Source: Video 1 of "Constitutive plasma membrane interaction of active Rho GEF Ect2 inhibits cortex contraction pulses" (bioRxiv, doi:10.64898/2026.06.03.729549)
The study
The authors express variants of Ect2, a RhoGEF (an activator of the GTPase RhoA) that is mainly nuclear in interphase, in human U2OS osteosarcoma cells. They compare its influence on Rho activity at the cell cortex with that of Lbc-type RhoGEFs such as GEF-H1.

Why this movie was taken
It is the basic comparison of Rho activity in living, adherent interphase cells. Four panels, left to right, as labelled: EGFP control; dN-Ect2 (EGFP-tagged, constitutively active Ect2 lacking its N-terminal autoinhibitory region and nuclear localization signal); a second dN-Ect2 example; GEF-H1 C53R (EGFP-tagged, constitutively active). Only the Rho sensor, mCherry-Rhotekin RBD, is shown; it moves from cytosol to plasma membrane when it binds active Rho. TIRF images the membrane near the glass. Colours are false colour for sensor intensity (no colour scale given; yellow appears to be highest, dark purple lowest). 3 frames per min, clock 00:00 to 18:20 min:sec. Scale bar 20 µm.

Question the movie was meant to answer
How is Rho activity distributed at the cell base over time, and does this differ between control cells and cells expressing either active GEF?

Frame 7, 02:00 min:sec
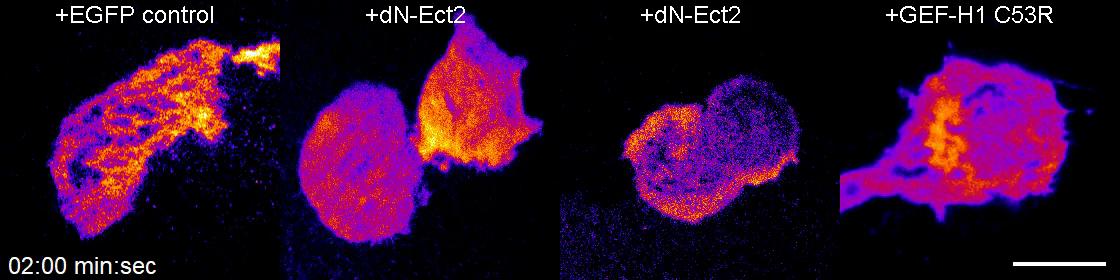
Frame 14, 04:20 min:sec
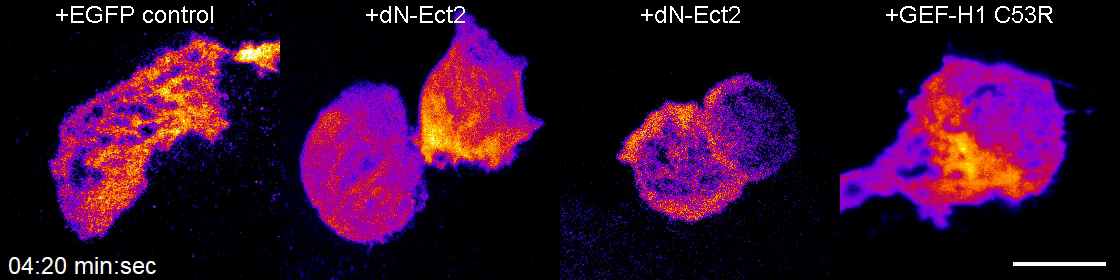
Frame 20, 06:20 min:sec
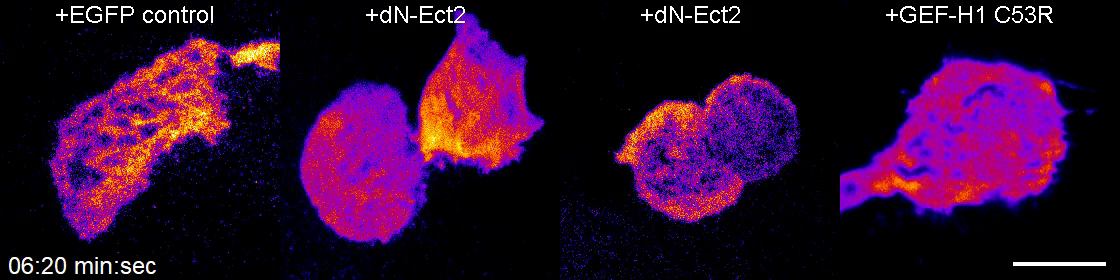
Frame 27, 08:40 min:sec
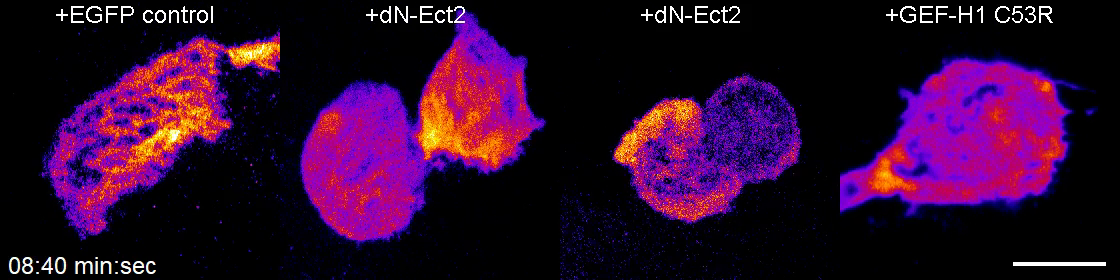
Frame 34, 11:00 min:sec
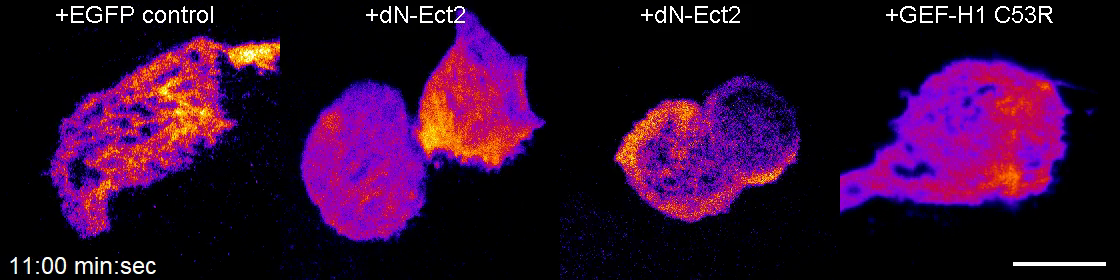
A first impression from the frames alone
Touching dN-Ect2 cells circulate Rho in opposite senses, like meshed gears. Frames: the partner's band goes lower junction, border, upper junction, far margin. The neighbour's strongest zone shifts from its upper margin (about 06:20-08:40) to its far tip (about 09:20-10:20), then its lower margin (about 14:40-15:40), the opposite rotation. Inference: opposite rotations imply the same direction of travel along the shared border, so the waves could be coupled there mechanically or through junctions. The neighbour looks slower: its lower zone is strong near 00:00 and again near 15:40. Any coupling would then bias direction rather than lock phase. Part of the border signal could also belong to the neighbour. One pair cannot exclude chance.

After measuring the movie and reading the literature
Touching cells' contraction waves circle in opposite directions
In 2 of 2 touching pairs where both waves could be followed, human cells given an always-active Ect2 carried a contraction signal (active Rho in one pair, myosin in the other) round their edges in opposite directions, but nothing tests whether contact causes this and two pairs would match by chance one time in four.

No test of cause was possible: no contact was cut, the border membranes share one label, and 2 pairs are too few. The one timing test available, 1:1 locking in Video 1, came out negative.

Active Ect2 lacking its N-terminus makes some U2OS cells carry a slow band of Rho activity round their adherent edge. The paper shows this one cell at a time. The first reader proposed that two touching cells in Video 1 turn in opposite senses, coupled at their border.

The opposite senses are real. Edge kymographs of recovered intensity show two clockwise turns in the right cell at 17-18 degrees per frame, repeating every 26 frames (8.7 min). The left cell shows one counter-clockwise sweep, upper margin at frame 23, tip at 30, bottom at 48-50, at about 5 degrees per frame (r = -0.99, unchanged after correcting brightness drift). Time-shuffled controls do not reproduce either sense (p = 0.003; p < 0.001). The left cell gives one sweep only, and its passage along the border is unseen, so shared travel there is inferred.

A second pair sits unremarked in Video 4, a myosin movie. The main cell's band runs back, contact side, front. The neighbour, half in view, also goes dark at the back before the front: from contact to front, onset runs from frame 22 to 27 and 82 to 88, offset from 48 to 55 and 101 to 119. Its back half lights almost together, which weakens the evidence. The senses are again opposite, making 2 of 2 scorable pairs. The tilted view could reverse both senses, not their relation. At the contact the neighbour follows by 7 frames, then 13; repeat times are about 55 and 60 frames, so locking is not shown. In Video 1 the periods differ, and the partner's second passage starts no equal crest in the neighbour.

Of three cells without a visible waving partner, two run clockwise and one counter-clockwise. Two randomly handed pairs would both be opposite a quarter of the time. Mirrored sister cells are another possibility. I slightly favour independent waves (about 53%) over contact bias (about 30%).

The paper's arrows mark one cell of each pair, and keyword searches found no mention of relative rotation. The nearest opened paper reports frequency locking of actin waves in endothelial groups; others cover opposite phase defects within one oocyte and synchronised fibroblast forces. What remains new is opposite rotation across a contact, in two pairs. Scoring touching pairs in the authors' existing recordings would separate bias from chance.

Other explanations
A. Contact biases direction without phase lock (mechanical pull or junctional signal), about 30%. For: 2 of 2 pairs; order of events at the contact in 2 of 2 movie 4 cycles. Against: n = 2, no 1:1 timing in movie 1, lag grows from 7 to 13 frames in movie 4, no perturbation.
B. Mirror-image handedness inherited by sister cells, or set by mirrored shape, with no ongoing coupling, about 12%. Fits 2 of 2 pairs; lineage and history are not shown.
C. Artefact (drift, bleaching, display scaling, spill-over), under 3%. The sweep survives brightness normalisation, lies on the far edge away from the partner, and the two cells run opposite ways in the same frames.
D. One wave passed round both cells as a figure of eight, under 5%. In movie 1's second cycle both cells are active in separate places at once, with different periods.
E. 1:1 phase locking: rejected in movie 1; not shown in movie 4 (onset repeat about 55 versus 60 frames; sinusoid fits 56 versus 58).

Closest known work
Nearest opened: PMC10499792 (selected passages). Actin-wave nucleation frequencies of neighbouring endothelial cells lock during collective rotation through nearest-neighbour coupling; calcium depletion disrupts coordination. Same: wave oscillators in touching cells. Differs: frequency of actin waves in migrating cells, not rotation sense. Left as new: opposite rotation senses of peripheral Rho/myosin waves across a contact, in 2 of 2 pairs.
PMC9206115 (opened, selected passages): Ect2 lacking its NLS with RGA-3/4 gives Rho spiral waves in frog oocytes; in its model phase defects arise in oppositely signed pairs. Same: Ect2-driven Rho waves, paired opposite rotation. Differs: within one cell.
PMC13738475 (opened, abstract only): force oscillations propagate between neighbouring fibroblasts and synchronise. Differs: no circumferential wave or rotation sense.
PMC5362241 and PMC10918254 (search listing only).
9 searches of titles and abstracts found no paper on opposite rotation senses in touching cells; this is not proof of absence.

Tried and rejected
One fixed handedness: rejected, both senses occur. 1:1 locking in movie 1: rejected. Border band as the neighbour's wave: not favoured, it has the partner's repeat and continuity. Movie 2 pair: rough kymographs show no clean rotation in both cells, not counted. Panel 2 of movie 1 as a numerical negative control: failed as a control, because the relative-variation measure gave 0.052 both in a panel 2 cell and in the waving neighbour (0.018 in the other panel 2 cell; undefined for the partner). A neighbour speed fit over too wide an arc (-4.5 deg/frame, r = -0.73) was replaced by the 55-240 degree arc. Movie 4 neighbour: the back half lights nearly together, with -30 degrees slightly before -60 (frames 20 and 22), and second-cycle offsets are not monotonic (103, 104, 101, 116, 119); the sense rests on the contact-to-front half.

